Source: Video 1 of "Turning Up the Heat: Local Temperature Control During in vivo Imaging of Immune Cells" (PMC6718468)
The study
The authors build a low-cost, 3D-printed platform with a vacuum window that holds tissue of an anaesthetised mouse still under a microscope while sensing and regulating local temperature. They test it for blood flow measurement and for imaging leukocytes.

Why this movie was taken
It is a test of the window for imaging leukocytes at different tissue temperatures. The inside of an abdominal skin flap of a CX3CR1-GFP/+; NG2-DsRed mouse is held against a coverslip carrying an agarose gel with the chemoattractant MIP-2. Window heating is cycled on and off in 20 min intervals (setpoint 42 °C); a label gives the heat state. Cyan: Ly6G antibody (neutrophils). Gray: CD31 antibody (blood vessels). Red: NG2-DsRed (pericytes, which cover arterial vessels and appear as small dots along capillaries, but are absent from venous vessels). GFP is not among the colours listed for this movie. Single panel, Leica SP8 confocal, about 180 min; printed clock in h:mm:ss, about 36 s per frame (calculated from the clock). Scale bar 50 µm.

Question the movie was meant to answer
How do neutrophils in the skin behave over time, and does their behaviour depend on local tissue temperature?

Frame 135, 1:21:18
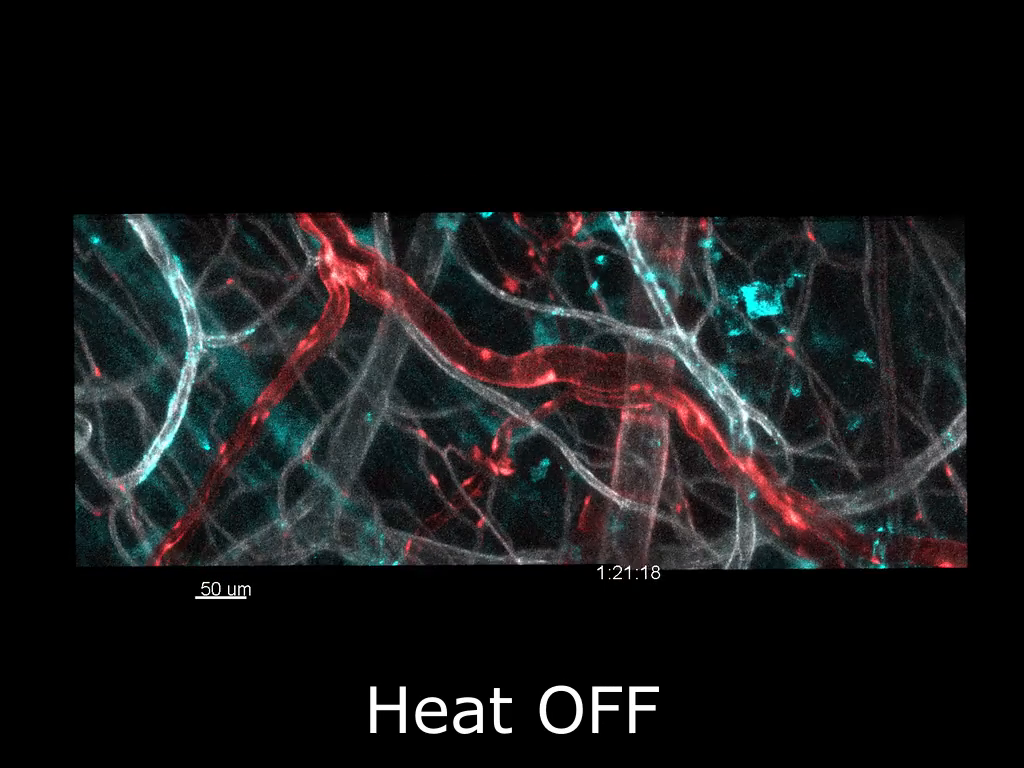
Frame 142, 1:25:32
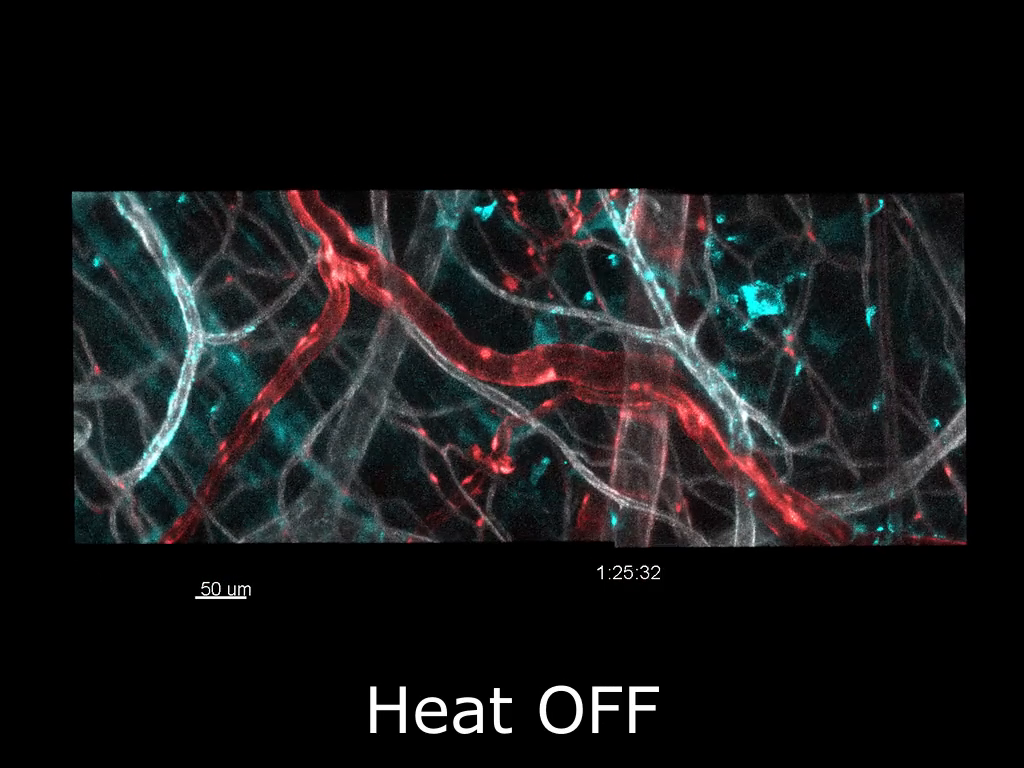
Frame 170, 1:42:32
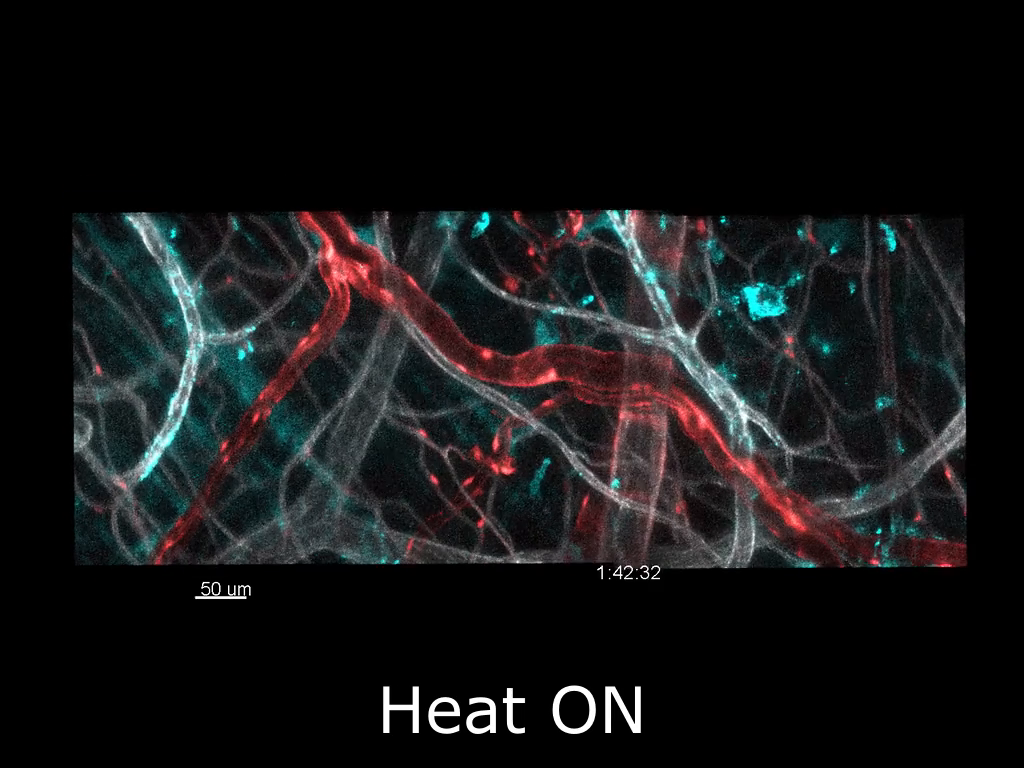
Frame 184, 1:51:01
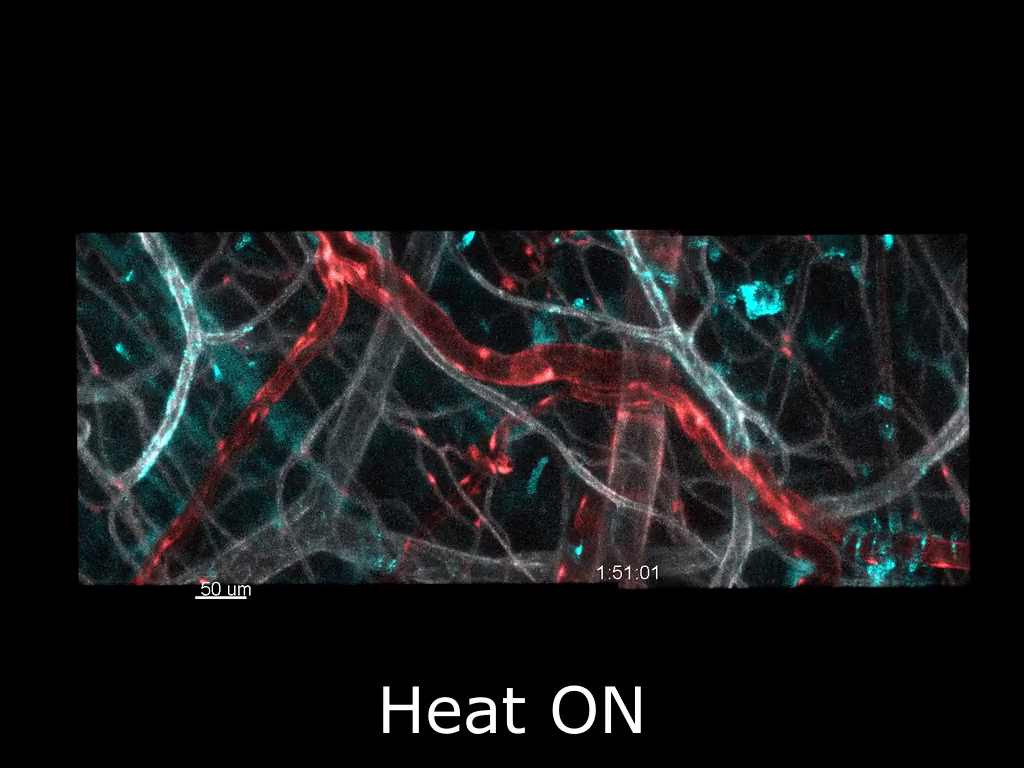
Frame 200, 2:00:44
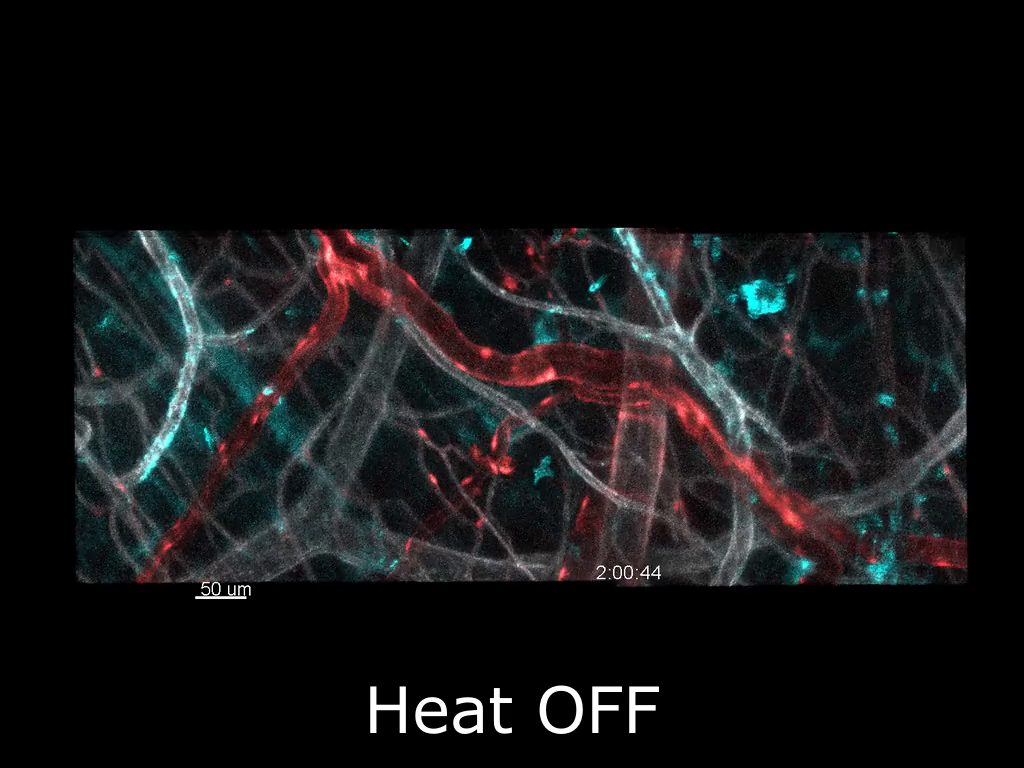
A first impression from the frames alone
Neutrophils park one by one along a straight deep structure and build a linear column. Seen: a Ly6G cell settles on this straight, sparsely branching structure at about 1:16-1:31, and signal stays at that spot for more than an hour. A second body sits just below it from about 1:47 and others sit above it from about 1:57. By 2:40-2:58 the middle bodies form a nearly continuous strip roughly 60 µm long, with more Ly6G above and below on the same line, about 200 µm in all. The notes follow single cells on a 'thin vessel' but miss this progressive alignment. Inference: the structure could be a nerve bundle or a deep arteriole whose NG2-positive sheath retains neutrophils. Its straightness and weak CD31 make a nerve worth testing. The strip could also be a second, slow, linear aggregate unlike the compact cluster.

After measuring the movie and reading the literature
Neutrophils gather beside one thin straight vessel-like tube
In one movie of chemokine-treated mouse skin, about five or six neutrophil bodies stopped one after another beside a single thin, straight, vessel-like tube, making a broken row that the tissue right next to it did not show.

What cannot be tested comes first: the movie is one projection of one animal, with no depth, no nerve or muscle marker, and no second movie with neutrophils labelled. The cause of stopping and the identity of the tube are therefore open.

The accumulation is seen. In the right-hand window, outside the cluster, 5 of 7 parked bodies lie within 18 pixels of the tube, and 5 of 5 or 6 of 6 with stricter definitions, although this corridor is 17.6% of the area. Signal there grows from zero to about 740 pixels, while parallel corridors end low, one after a passing peak. Parallel lines are 0-1% occupied against 11% on the tube. Against it, 3.7% of distant lines match or beat the tube, chiefly over the left venule and bright patches, and the line was picked after seeing the cells. The row is broken, with under half the line occupied.

The opening event was misread. The cell at 1:16 crawls up the tube's left edge and probably becomes the body parked near the top by about 1:35; its identity there is uncertain. A different body enters from the lower left, stops at about 1:24 and stays to the end. Others follow at about 1:41 and 1:51, and late arrivals from the right help fill a strip of about 60-65 µm. Growth crosses several heat switches while other colors fade, so a focus artefact is unlikely.

The tube shows two parallel rails with weak NG2 across them, more like a small vessel than a nerve, but its color ratio falls within the spread of three capillary segments. I favor, at about 60%, neutrophils following and pausing on the outside of this one microvessel. That they are outside the blood is inferred from side entry. Two results limit the claim: large NG2 arterioles collect almost none (0.2% on them, 1.1% with surroundings), so NG2 cover alone is not the reason; and parked cells are barely closer to other vessels than the corridor is (39% against 32%), although direct crossings were masked from that test.

The authors tracked only migrating cells; their picture of this region has tracks near the tube but marks no row. A review I opened describes extravasated neutrophils using pericytes on capillaries and arterioles as paths in NG2-DsRed skin. What is left as new is long stopping in a row on one tube.

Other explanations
(1) Nerve or neurovascular strand with neutrophils in its sheath: ~15%. For: straight, sparsely branching, weak signal, and large NG2 arterioles gather none. Against: paired rails with NG2 across them look vessel-like; no nerve marker. (2) Projection: cells stopping at other thin vessels or matrix in another plane: ~19%. For: the first long-term body came in beside a crossing capillary; the tube slid ~20 px against the network, mostly before cells settled. Against: 39% of parked pixels lie within 10 px of another vessel versus 32% of all corridor pixels, so little enrichment at neighbours; but this mask blanks vessels crossing within 11 px of the tube, so crossings themselves are untested. (3) Arrest inside the tube or a lymphatic: ~5%. Against: sideways entry and edge positions. (4) Focus or display artefact: ~1%. Against: individual arrivals seen, growth continues over several heat switches while red and gray fade, no repeated frames. A second swarm-like aggregate is not needed: about six bodies over ~100 min.

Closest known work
PMC6530229 (review, passages opened): describes Stark et al. 2013 (original not opened), where in inflamed NG2-DsRed mouse skin extravasated neutrophils and monocytes contact capillary and arteriolar pericytes through MIF and ICAM-1, and pericytes form pathways along these vessels. Same: skin, NG2-DsRed, myeloid cells following capillaries/arterioles. Left as new: stopping for tens of minutes to >90 min in a row on one tube, with MIP-2 instead of TNF, n = 1 tube. PMC9672103 (passages opened): hotspots near mast cells on venules, in cremaster; also says mast cells position along dermal arteriolar walls. Differs: exit from venules, mast cells labelled. PMC9375156 (abstract only): neutrophils accumulate at the epineurium after nerve injury; differs: injured nerve. PMC5347029 (abstract only): neutrophils enter and crawl in lymphatics of cremaster.

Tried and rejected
First automatic trace locked onto the left capillary after frame ~264 and gave false off-axis counts; replaced by a trace held near its frame-256 position. First large-arteriole comparison was biased against cyan pixels; redone with an early-frame mask. My earlier statement that at least three cells passed along the axis is reduced to two, one of which probably parked. My earlier suggestion that bodies favor places near other vessels is not supported (39% vs 32%). Red/gray ratio as an identity test failed. Arrival confined to one heat state: not so, first long-term body in OFF, second near the start of ON. No consistent brightness step at heat switches. No repeated frames.

